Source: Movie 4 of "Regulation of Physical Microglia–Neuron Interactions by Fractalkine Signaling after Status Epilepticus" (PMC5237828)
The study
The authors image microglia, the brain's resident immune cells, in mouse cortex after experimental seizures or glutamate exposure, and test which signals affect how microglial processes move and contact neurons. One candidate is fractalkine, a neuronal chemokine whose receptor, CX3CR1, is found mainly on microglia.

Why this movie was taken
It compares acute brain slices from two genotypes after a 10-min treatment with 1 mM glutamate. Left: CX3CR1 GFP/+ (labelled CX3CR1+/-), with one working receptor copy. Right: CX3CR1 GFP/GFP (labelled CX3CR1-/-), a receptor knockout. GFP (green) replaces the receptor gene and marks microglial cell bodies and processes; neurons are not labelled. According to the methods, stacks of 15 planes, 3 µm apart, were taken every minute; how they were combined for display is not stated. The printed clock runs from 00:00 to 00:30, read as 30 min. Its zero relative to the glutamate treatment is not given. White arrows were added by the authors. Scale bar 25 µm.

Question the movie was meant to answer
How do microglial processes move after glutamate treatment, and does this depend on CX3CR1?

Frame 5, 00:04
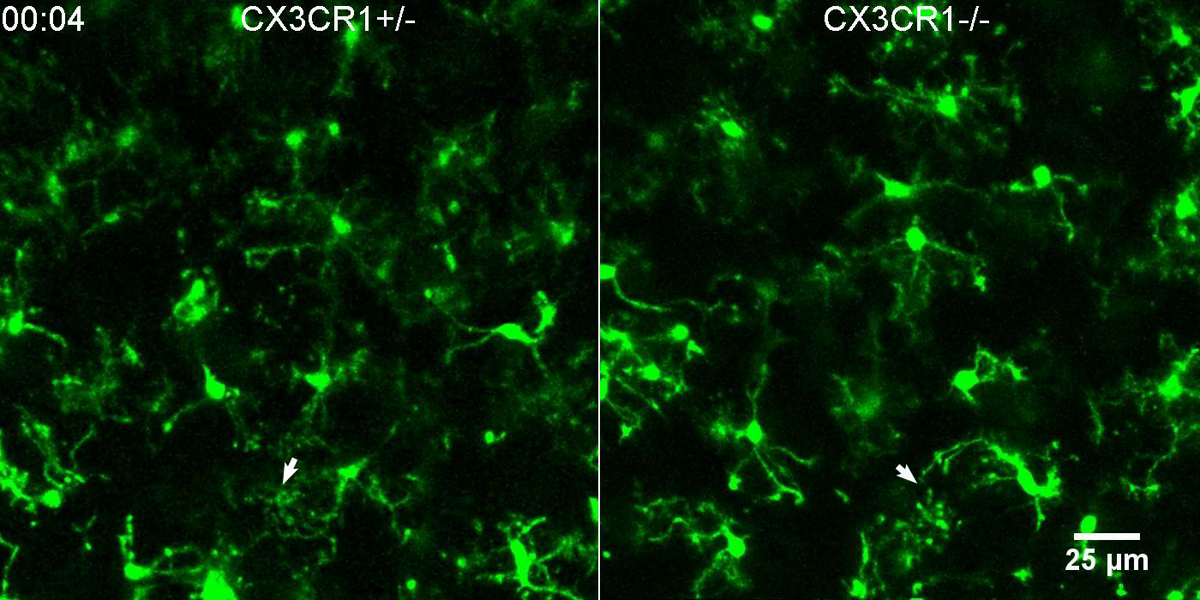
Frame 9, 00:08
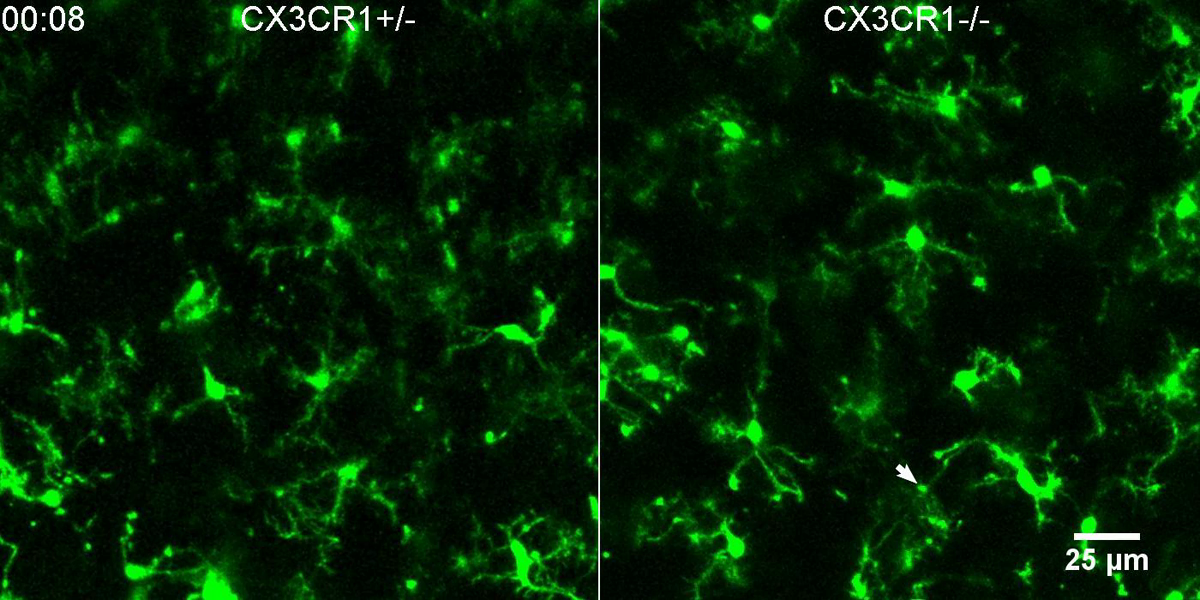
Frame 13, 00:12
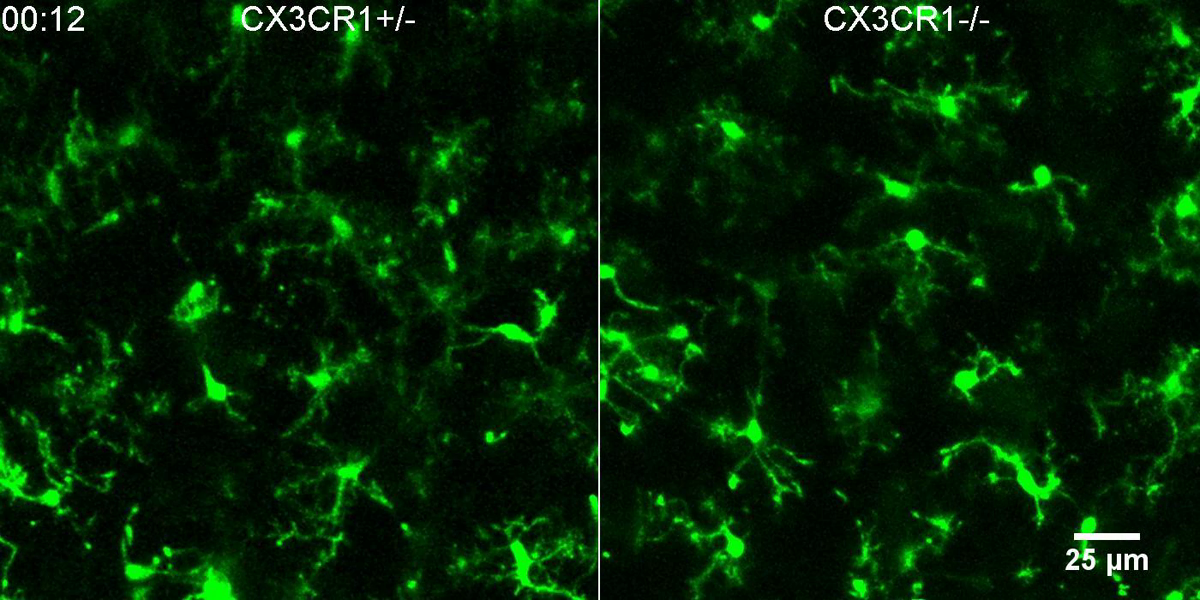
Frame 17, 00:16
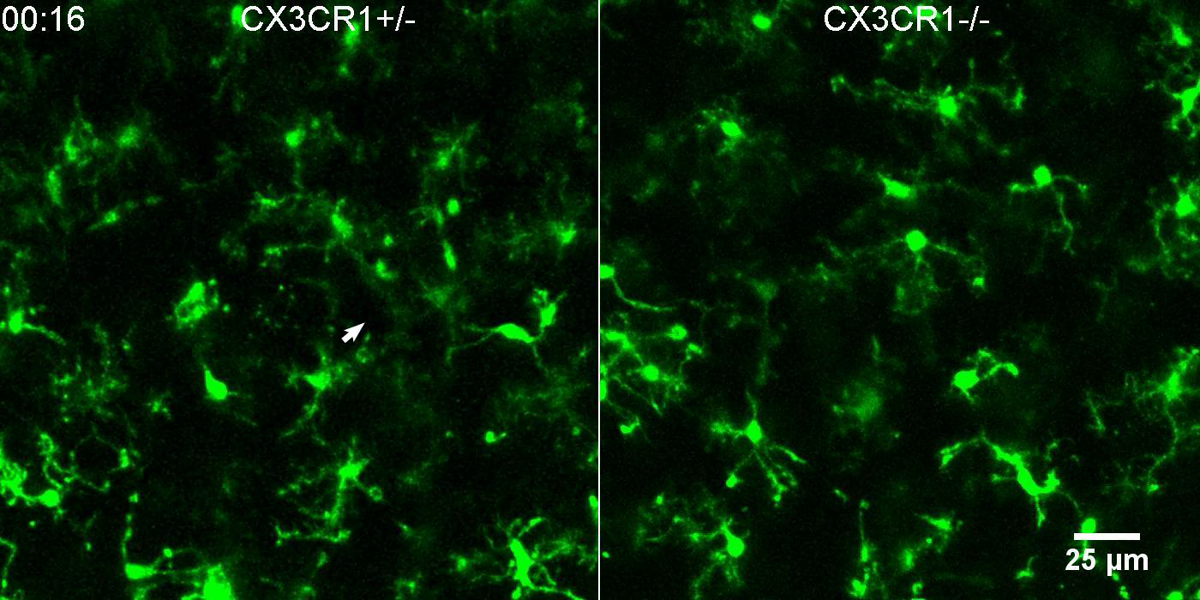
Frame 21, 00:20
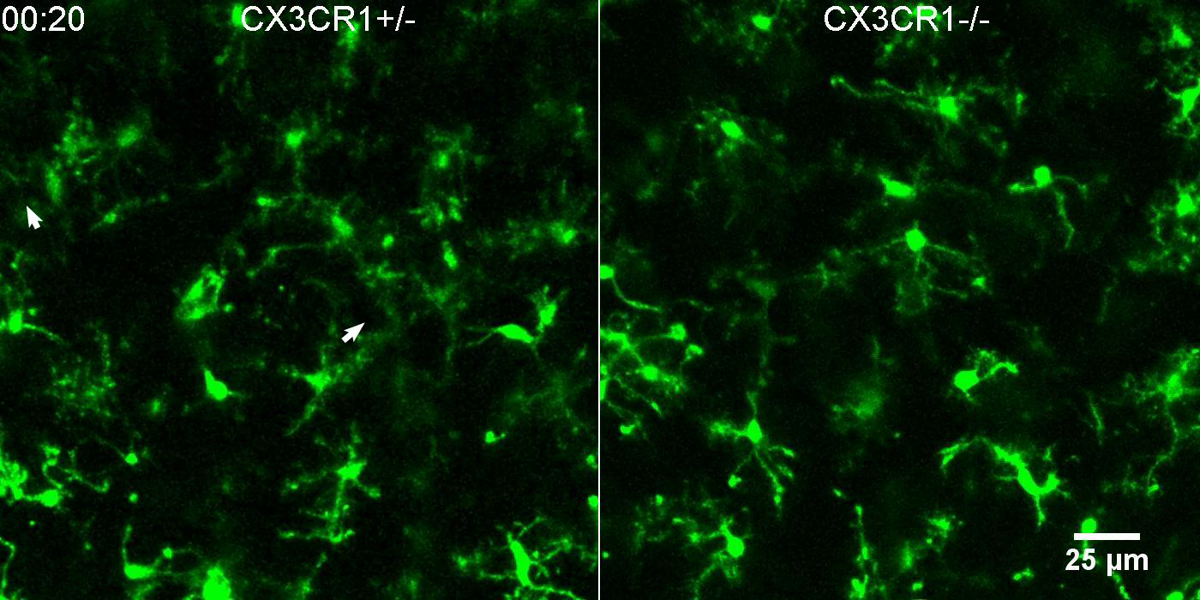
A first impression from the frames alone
Processes from neighbouring arbors repeatedly gather as a mesh, collapse to a point and let go; four marked heterozygous gatherings against one in the knockout. Frames: a loose mesh condenses to a node about 3-5 µm wide and dissolves within minutes at two heterozygous sites and one knockout site. Two more heterozygous sites condense near the end. Knowledge: purines sensed by P2Y12 draw out microglial processes, so a brief point source could do this. Inference: CX3CR1 may raise how often such foci start without being needed for the gathering or the release. The knockout node shows that the machinery remains. The fact that processes let go without visible damage suggests a physiological cue and not a lesion.

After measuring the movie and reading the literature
Microglial branches briefly gather, fewer without fractalkine receptor
After glutamate, fine branches of brain immune cells meet at a spot a few micrometres wide and, at three of the five marked spots, are seen to let go within minutes; this is what the movie was made to show, and the paper already counts it as rarer without the fractalkine receptor.

In these glutamate-treated slices a loose mesh of microglial branch tips sometimes pulls together into one small bright spot and, where filming lasts long enough, falls apart.

What this movie cannot test comes first. It has one field per genotype, no labelled neurons, no ATP sensor and no P2Y12 block. Four marked events against one is not significant (p = 0.375), and arrows are not a census: I found one likely unmarked heterozygous gathering.

What is seen is solid. All five marked sites condense, and three of the five are also seen to release. At the first heterozygous site the centre brightens from 29 to 151 by frame 7 while its surround dims, then falls to 59 by frame 10. The knockout site goes from 16 to 132 at frame 8 and to 23 by frame 12. The central heterozygous site is dim but forms and dissolves. Two late sites peak as the movie ends. Measured widths are about 3-5 µm. Drift is below half a pixel. More than one source is clear at only two of the five sites; the first is mainly one cell's mesh, and no marked site gathers twice.

The gathering recurs in all four other movies, all heterozygous: at four of four measured sites after seizures, at one site each after glutamate and on a dendrite, and weakly with IL-1β. None shows a knockout or an untreated control throughout.

The interpretation is essentially the authors' own. They name the event microglial process convergence, with foci of 2-8 µm. It nearly vanishes without P2Y12. Receptor knockout about halves it after glutamate but not at baseline, and glutamate gives no significant rise with a fractalkine-blocking antibody. IL-1β still raises it in the knockout, which is direct support for 'machinery intact, fewer starts'. Convergence time is said not to differ, without data. The knockout strip in Figure 6a looks like this movie's site.

The weakest step is 'no damage, so a physiological cue'. Processes also retract from swollen axons after recovery, so letting go does not exclude injury. Continued neuronal calcium responses favour, but do not prove, a healthy target.

Verdict: confirmed, correctly interpreted in the main, and already published from this very movie. Whether release differs by genotype stays open; one knockout event cannot decide it.

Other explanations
1. Drift, focus or projection overlap making false nodes. For: display method unstated. Against: drift at most 0.4 px; at H1, H2, H3 and K1 the ring dims as or after the core brightens. 0.02.
2. Ordinary tip swelling of one process. For: many detector hits are this, e.g. (803,324). Against: a many-branched mesh empties into H1, H3 and K1. 0.03 for those three; about 0.15 for dim H2 and edge site H4.
3. Focal microdamage or a swollen axon. For: in PMC4916329 processes gather on swollen axons and retract after recovery, so letting go does not exclude injury. Against: neurons still give calcium responses to repeated glutamate (Fig 4), and the Movie 3 dendrite looks intact. Not testable in this movie. 0.25.
4. Field choice, slice health or arrow selection rather than genotype. For: one field each, an unmarked left event, no blinding stated in the Methods. Against: n = 7-13 slices, similar cell counts, antibody block. For this movie's exact ratio 0.3; for the group effect 0.1.
5. Astrocytic ATP source. Against: carbenoxolone and fluoroacetate leave MPC numbers unchanged. 0.1.

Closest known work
PMC5237828 (opened; source paper), the nearest: same movie, events, genotype difference and P2Y12 explanation. Nothing is left as new except that release duration is not plotted by genotype, and one knockout event cannot answer that.
PMC4916329 (opened, passages): ATP-dependent process gathering and later retraction in cortical slices, but on stimulated, swollen axons, no CX3CR1 comparison in the passages read.
Eyo 2015 (not found in the searchable set; known only as cited by the source): low-calcium MPCs onto dendrites, P2Y12-dependent, unaltered in CX3CR1 knockout according to the source.
PMC13476746 (not opened; abstract opening only): CX3CR1-deficient microglia at laser lesions; different stimulus.

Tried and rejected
Automatic transient-spot detection and optical-flow convergence as an unbiased count: recovers 4 of 5 marked sites but is dominated by bulbous tips, and flow is unreliable at edges and first frames, so no genotype count was taken. Automated arrow tracking across movies gave no output and was replaced by site measurements. Knockout candidate (803,324) rejected as one process tip. The first H4 placement landed on an early bright edge structure and was redone.

